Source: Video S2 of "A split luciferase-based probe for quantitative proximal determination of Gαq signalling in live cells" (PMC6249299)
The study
The authors build a split-luciferase sensor for the interaction of Gαq with phospholipase C-β3 and test it in live HEK293T cells expressing different Gαq-coupled receptors. One fragment of a red click-beetle luciferase is fused to PLC-β3, the other is inserted into Gαq; light is emitted when the two fragments come together and D-luciferin is present.

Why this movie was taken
It is the antagonist-mode recording of the live imaging test. HEK293T cells expressing the sensor and the human muscarinic M3 receptor were given the antagonist atropine (100 nM) before the first frame; the agonist oxotremorine (100 nM) was added after the first frame. Luminescence was imaged at 37 °C with an EM-CCD camera, 5 min exposure per frame. The single panel shows a grey transmitted-light-type image with a red overlay, presumably the luminescence in false colour (no label confirms this). No clock or scale bar is visible in the frames supplied.

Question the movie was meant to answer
How does the luminescence of the cells behave over time under these conditions, and where is any signal located?

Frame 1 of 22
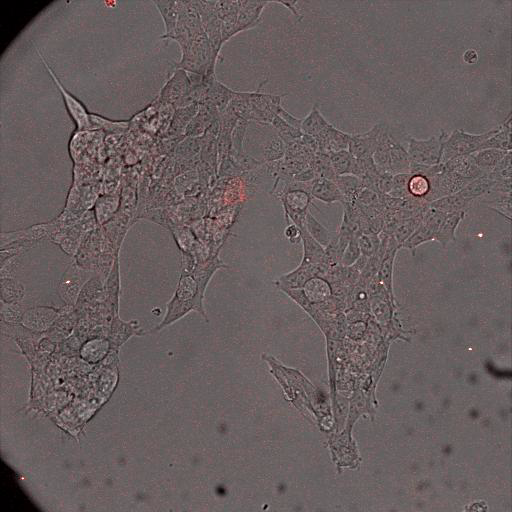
The HEK293T cells here carry a sensor for the first step of muscarinic signalling. Normally, agonist-bound M3 receptor makes Gαq swap GDP for GTP; active Gαq then binds PLC-β3 at the plasma membrane, and the lipase cleaves PIP2 into IP3 and diacylglycerol, releasing stored calcium. In the sensor, that Gαq–PLC-β3 contact brings the two luciferase halves together, so light reports the encounter itself, upstream of calcium. Atropine already occupies the receptors, and oxotremorine comes after this frame. The test is whether the blocked receptor keeps Gαq from engaging PLC-β3.

The cells are at rest with antagonist on board. They form flat, adherent islands with spiky protrusions at free edges, thicker where cells pile up. The overlay, presumably luminescence, is strongest in a rounded, refractile cell on the right-hand island, which may be in mitosis or detaching, and in one patch within the central cluster; a small emitter sits at the upper edge of the field. The piled-up cells on the left also emit, diffusely and about half as strongly as the patch, while the thin sheets barely exceed empty substrate. This is probably basal complementation without agonist, uneven because transient transfection gives cells different amounts of sensor and because thick layers sum more light. Pinpoint specks, some over cell-free areas, are probably detector events from the long exposure. The signal is too coarse to assign to membrane or cytoplasm.

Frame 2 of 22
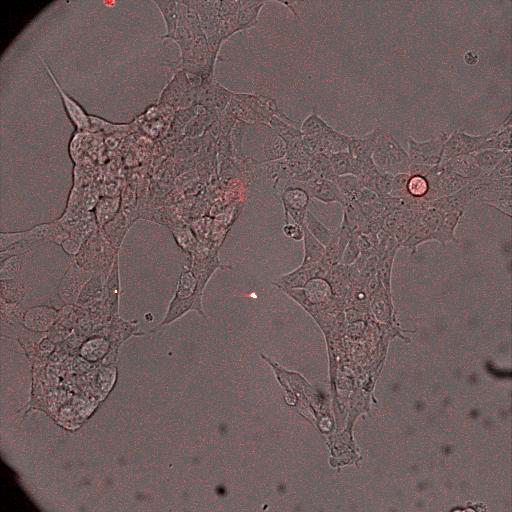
Atropine appears to be holding the M3 receptors silent through the first exposure after oxotremorine: no new cells light up, and the patch in the central cluster and the rounded cell remain the strongest emitters within the islands. Atropine is a competitive, high-affinity muscarinic antagonist, so an equal concentration of agonist should displace little of it. Slow exit need not explain the block, since a tabulated radioligand value for atropine leaving M3 is about one per minute (PMC10139132). Most Gαq should therefore stay GDP-bound and apart from PLC-β3. Empty substrate nearly doubles its signal in this exposure, so most of the added tint is a raised background. Above that background the piled-up left cells, the patch and the rounded cell gain only slightly, in about the proportions they had before agonist.

The persistent light fits basal complementation in high-expressing or thickly piled cells, though some receptor-independent Gαq activity could contribute. The pinpoint specks have mostly changed places, supporting detector events. The cells remain motile: the lower-left island has drawn in its pointed free edge, probably ordinary protrusion turnover. The rounded cell has neither divided nor respread.

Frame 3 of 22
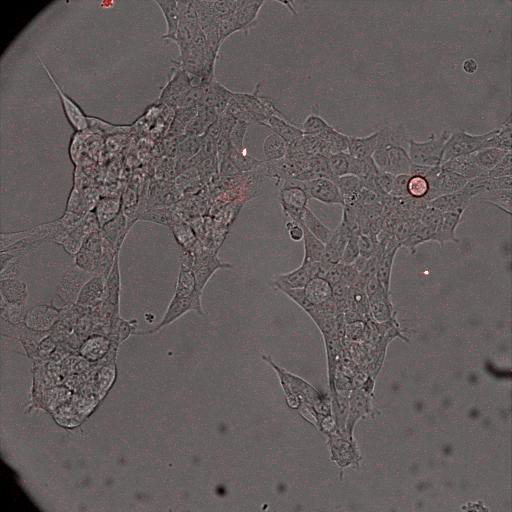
Atropine still appears to hold the M3–Gαq step closed a second exposure after oxotremorine, as no further cells have lit up. The tint over cell-free areas has fallen sharply, so much of the previous exposure's colour was background. Light belonging to the cells has fallen too: above background, the patch in the central cluster and the piled-up left cells are now about a third weaker than before agonist was given. That is the opposite of agonist driving Gαq onto PLC-β3. It may reflect handling, such as brief cooling or dilution of luciferin when drug was added, or afterglow from exposure to light; the recording does not separate these.

The rounded cell weakens less and remains the brightest cell in the islands. The patch keeps its place but has become more ragged, which its dimming and photon noise could explain, though its cell may also be shifting within the pile. A small emitter at the upper edge of the field also persists, so unlike the jumping specks it is probably a real source, perhaps a loosely attached cell or debris.

The rounded cell shows no furrow and has not respread, which still allows either mitosis or detachment.

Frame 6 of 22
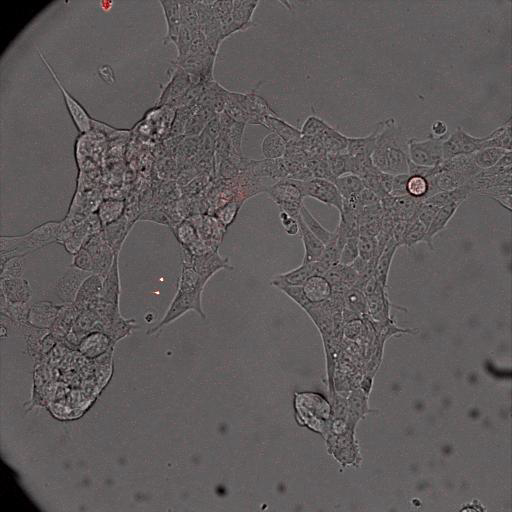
Three further exposures bring no recruitment of new emitting cells, so atropine still appears to keep agonist from driving Gαq onto PLC-β3 at a detectable level. The patch in the central cluster persists with little further change, as expected of basal complementation in cells rich in sensor. The rounded cell behaves differently: it loses about 40% of its light in steady steps over these three exposures, while the patch loses little. A loss so specific to one cell points to that cell's own state, perhaps failing ATP or luciferin supply or loss of sensor, rather than to the receptor block or the camera.

The silence does not reflect immobile cells. At the foot of the right-hand island, a tapered group pulls in its long process and contracts into a compact clump, mostly in the last step. Its adhesions probably released while actomyosin tension drew the cells together. Beside the glowing patch, cells have spread to form a clearer bridge to the right-hand island, bounded by a smooth, arched edge that suggests tension. Neither change brings new light, so this remodelling probably runs independently of M3–Gαq signalling.

The rounded cell still has no furrow, leaving mitosis and detachment unresolved.

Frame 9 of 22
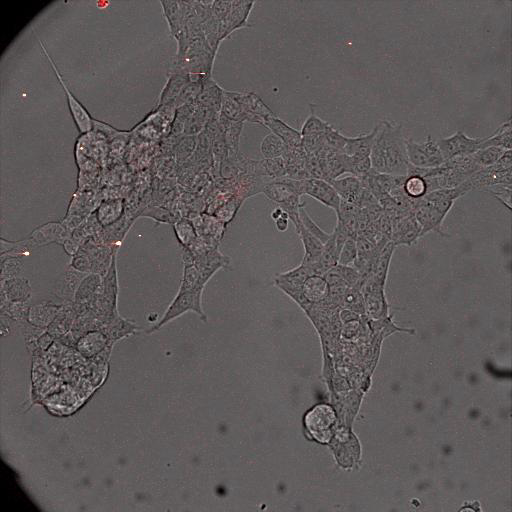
Atropine still appears to keep M3 from driving Gαq onto PLC-β3: about 40 minutes after oxotremorine, given 5-minute exposures, no further cells glow steadily. The brightest new points last one exposure, and some lie over empty substrate or carry straight readout-like tails, so they are detector hits rather than signalling cells.

The central patch holds steady, while the rounded cell keeps paling, exposure after exposure, to less than half its strength before agonist. Because the patch does not fall with it, this is a change in that cell: its luciferin or ATP supply may be failing, or it may be losing sensor or basal complementation. Still rounded with no furrow, it fits an ordinary mitosis less well, although a delayed one remains possible.

Beside the foot of the right-hand island, the retracted group tightens gradually from an angular clump into a near-sphere, probably as cortical tension and cell–cell adhesion outcompete substrate grip. Meanwhile, protrusions from the lower-left island and the central strand extend until their tips nearly or just touch, nearly closing the gap. Neither change brings sustained luminescence.

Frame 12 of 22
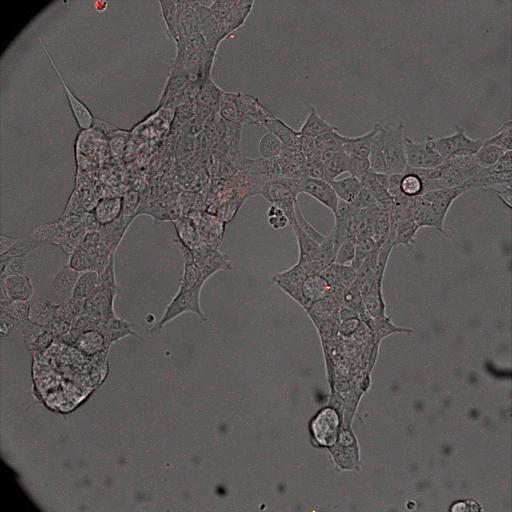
Atropine still appears to keep M3 from driving Gαq onto PLC-β3: by about 55 minutes after oxotremorine, no additional cell glows steadily. Enough unblocked M3 to let agonist act should produce light across many cells, so its absence argues against detectable escape from blockade. The patch in the central cluster persists with a soft, uneven outline; it is at most slightly stronger than in the preceding exposures and still below its level before agonist, consistent with basal complementation. The rounded cell loses about another third of its light over these exposures, to little more than a quarter of its first level, without dividing or respreading. An unusually long mitosis or loss of adhesion both remain possible, and the continued fall makes a failing cell more plausible.

The contracted group beside the foot of the right-hand island did not settle as a sphere. It gradually becomes a narrower oval pressed against the neighbouring cells, probably because cell–cell adhesion is pulling it against them. The protrusions from the lower-left island and the central strand now stand apart again, so any contact was not stable. This remodelling continues without new sustained luminescence.

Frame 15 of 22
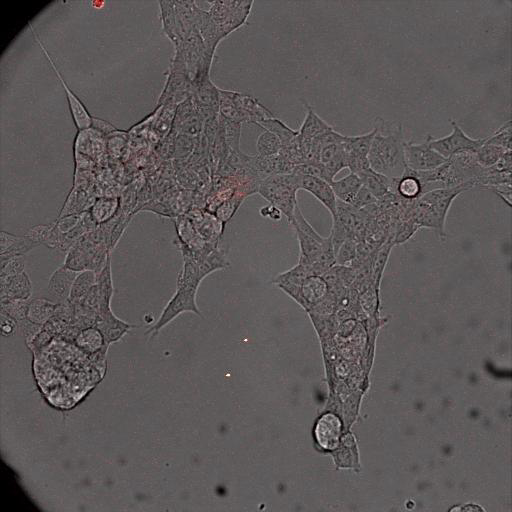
Atropine still appears to prevent any broad, strong engagement of PLC-β3 by Gαq about 70 minutes after oxotremorine, as no new cell becomes a steady emitter. The patch in the central cluster keeps its place and ragged form but has begun to brighten: over these exposures it strengthens by about a quarter, more than the flicker of empty substrate. It is still weaker than before agonist. The cause is open: basal complementation may be recovering, more sensor may be accumulating, or a small fraction of receptors may be escaping blockade. The rounded cell stops fading and settles at little more than a quarter of its first brightness, without a furrow or respreading, which makes an ordinary mitosis less likely.

The cells keep remodelling. The right-hand island withdraws the spike on its outer flank to a short stub, mostly in the last two steps, probably as tip adhesions let go and actomyosin pulls the process in. A thin strand within the gap in that island is last distinct one exposure ago and now seems gone, leaving a single smooth-edged opening; it probably broke or merged into the margin. The contracted group stays a compact oval against its neighbours.

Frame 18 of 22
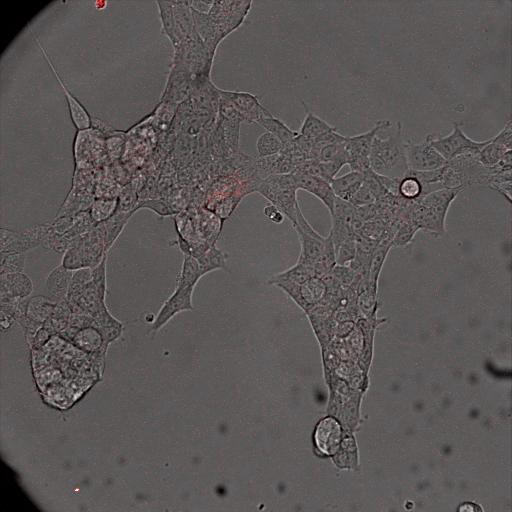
Atropine still appears to prevent a strong M3-driven response about 85 minutes after oxotremorine: no new cell becomes a bright sustained emitter. The central patch nevertheless sits slightly higher than in the preceding exposures, continuing a slow rise, and is now roughly half as bright again as its lowest level. The piled-up cells on the left also carry a faint cell-associated speckle, clearly above bare substrate and a little stronger than an hour ago. The drift is shallow, gradual and shared by cells that already emitted, which fits slowly rising basal complementation or thickening layers at least as well as agonist reaching a few receptors. The rounded cell stays faintly luminous, undivided and unspread.

Cells at the free edges are mainly drawing in. The lower-left island loses its pointed tip, which blunts in the last two steps, while the central strand's side spur shortens. Tip adhesions probably release under actomyosin tension. The lone cell at the upper left keeps its long, thin process, so not every protrusion is being withdrawn. The small gap in the right-hand island opens from a slit into a triangle, suggesting that neighbouring cells pull its corners apart.

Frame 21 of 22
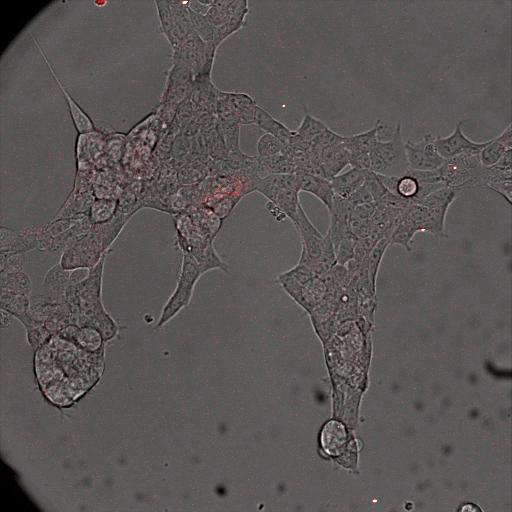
Atropine still appears to prevent a broad, strong M3-driven response about 100 minutes after oxotremorine, and the brightest new points again last one exposure, several over bare substrate. The cells that already emitted are slowly gaining light. The central patch rises by about a quarter over these exposures, to about twice its lowest level, and spreads down into the neighbouring piled cells. The piled-up left cells also strengthen, most visibly along their inner side. This brings both only back to about their levels before agonist. Recovering basal complementation, more sensor, thicker layers or slight receptor activity could each contribute. The rounded cell remains faint, undivided and unspread.

The islands keep contracting. The thick end of the lower-left island stays angular until the last step, then smooths into a rounded mass, probably because its remaining corner adhesions release and cortical tension rounds the cells up. The central strand narrows, and the right-hand island's outer stub is finally drawn in. Lower in that island, cells bunch into a raised group as the stalk below narrows. Beside the contracted oval, a small textured round body gives way two exposures ago to a larger, clear sphere that bulges past the stalk's edge and persists. It is probably that body swelling, or a bleb where membrane has lifted from the actin cortex.

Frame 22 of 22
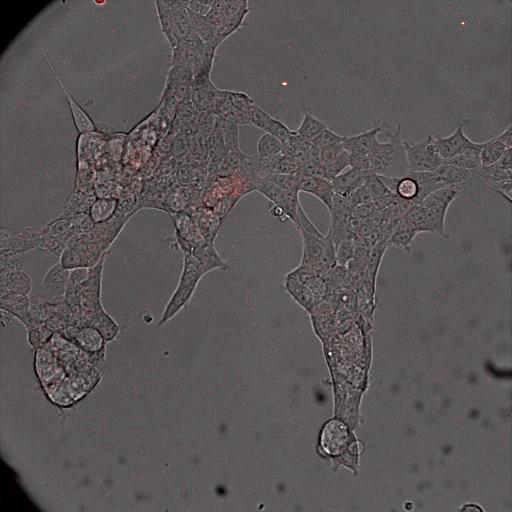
Atropine appears to have kept M3 from broadly driving Gαq onto PLC-β3 through to the end, about 105 minutes after oxotremorine. No additional cell becomes a steady emitter, and the brightest new points lie over bare substrate. The central patch holds the strength it had slowly regained, close to its level before agonist. That glow shows the luciferase still has luciferin and ATP there, so complete substrate exhaustion cannot explain the weak response. In the companion agonist recording of the same study, light spreads to many cells and the mean signal above background rises about fivefold, so the sensor can report activation on this timescale. The contrast makes receptor blockade the likeliest cause, although it comes from a different field and the two display scales may differ.

The right-hand island pulls in the pointed corner facing the central strand, which becomes a rounded edge in this single step, probably as its tip adhesions release under actomyosin tension. The clear sphere beside the contracted oval persists; blebs in other cells typically expand within about 30 seconds and retract over 1–2 minutes (PMC4632591), so a stalled bleb or a swollen small cell or fragment now seems likelier. The rounded cell ends undivided and unspread, making ordinary mitosis unlikely.

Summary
Agonist-bound M3 receptor normally loads Gαq with GTP, and active Gαq binds PLC-β3; here that contact rejoins the luciferase halves and makes light. Atropine occupied the receptors before the first frame, and oxotremorine followed it. Over about 105 minutes (assuming consecutive 5-minute exposures), HEK293T cells showed no strong, widespread response, consistent with Gαq staying largely apart from PLC-β3. Light already present before agonist, in a central patch and in the piled-up left cells, fell by about a third by 10 minutes and reached its lowest level at about 20–35 minutes. It then rose slowly from about 45 minutes to roughly its starting level, the patch about doubling from its minimum. A rounded cell faded steadily to little more than a quarter of its first brightness by 55 minutes, then stayed level without dividing or respreading. All these sources probably reflect basal complementation.

The cells stayed mechanically active. A tapered group beside the right-hand island clumped by about 25 minutes and was a compact oval by 55. The lower-left island rounded up and several free-edge protrusions shortened through 105 minutes, probably through adhesion release under actomyosin tension.

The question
The cells stay mostly dim after oxotremorine. Signal lies in the central patch, the piled-up left cells and, fading, the rounded cell, plus a small source at the upper edge; all are present in frame 1. The time course is a dip and slow recovery, not an agonist-like surge: background is high in frames 1–2, cell light is lowest around frames 5–8, and the patch and left pile climb through frame 22. Isolated bright points change place and are probably detector events. In the companion agonist recording, many cells light up: mean signal above background rises about fivefold, and clearly luminous area grows from about 6% to 46% of the field. Here that area is about 2% at the start and 1% at the end. The comparison supports atropine blockade, though the fields differ and display scales may too. Membrane versus cytoplasmic signal is unresolved.

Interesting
First, the rounded cell loses light from about 10 to 55 minutes while the patch holds or recovers, so the loss belongs to that cell. It could be arrested in mitosis or dying, with less ATP, luciferin or sensor. I am confident of the persistent rounding and the fading, but unsure of the cause. DNA, annexin V and ATP reporters would separate these.

Second, the islands compact and lose protrusions without matching bursts of luminescence. Actomyosin tension, perhaps increased by imaging conditions, could drive this independently of M3. I am confident of the retraction but not its cause. Vehicle-only and unimaged controls, plus a ROCK or myosin inhibitor, would test it.

Third, the patch and left pile brighten slowly from about 45 minutes, with weaker rises in the other islands, while empty substrate stays flat. Recovery of basal light after handling, sensor accumulation, thicker layers or slight receptor activation could each contribute. Slow atropine exit is a poor explanation: a tabulated radioligand value for its dissociation from M3 is about one per minute (PMC10139132), so competition should settle within minutes. I am confident of the rise but not its cause. Atropine without agonist, more atropine, a Gαq inhibitor such as YM-254890, and a constitutive luciferase with per-cell photon counts would test it.

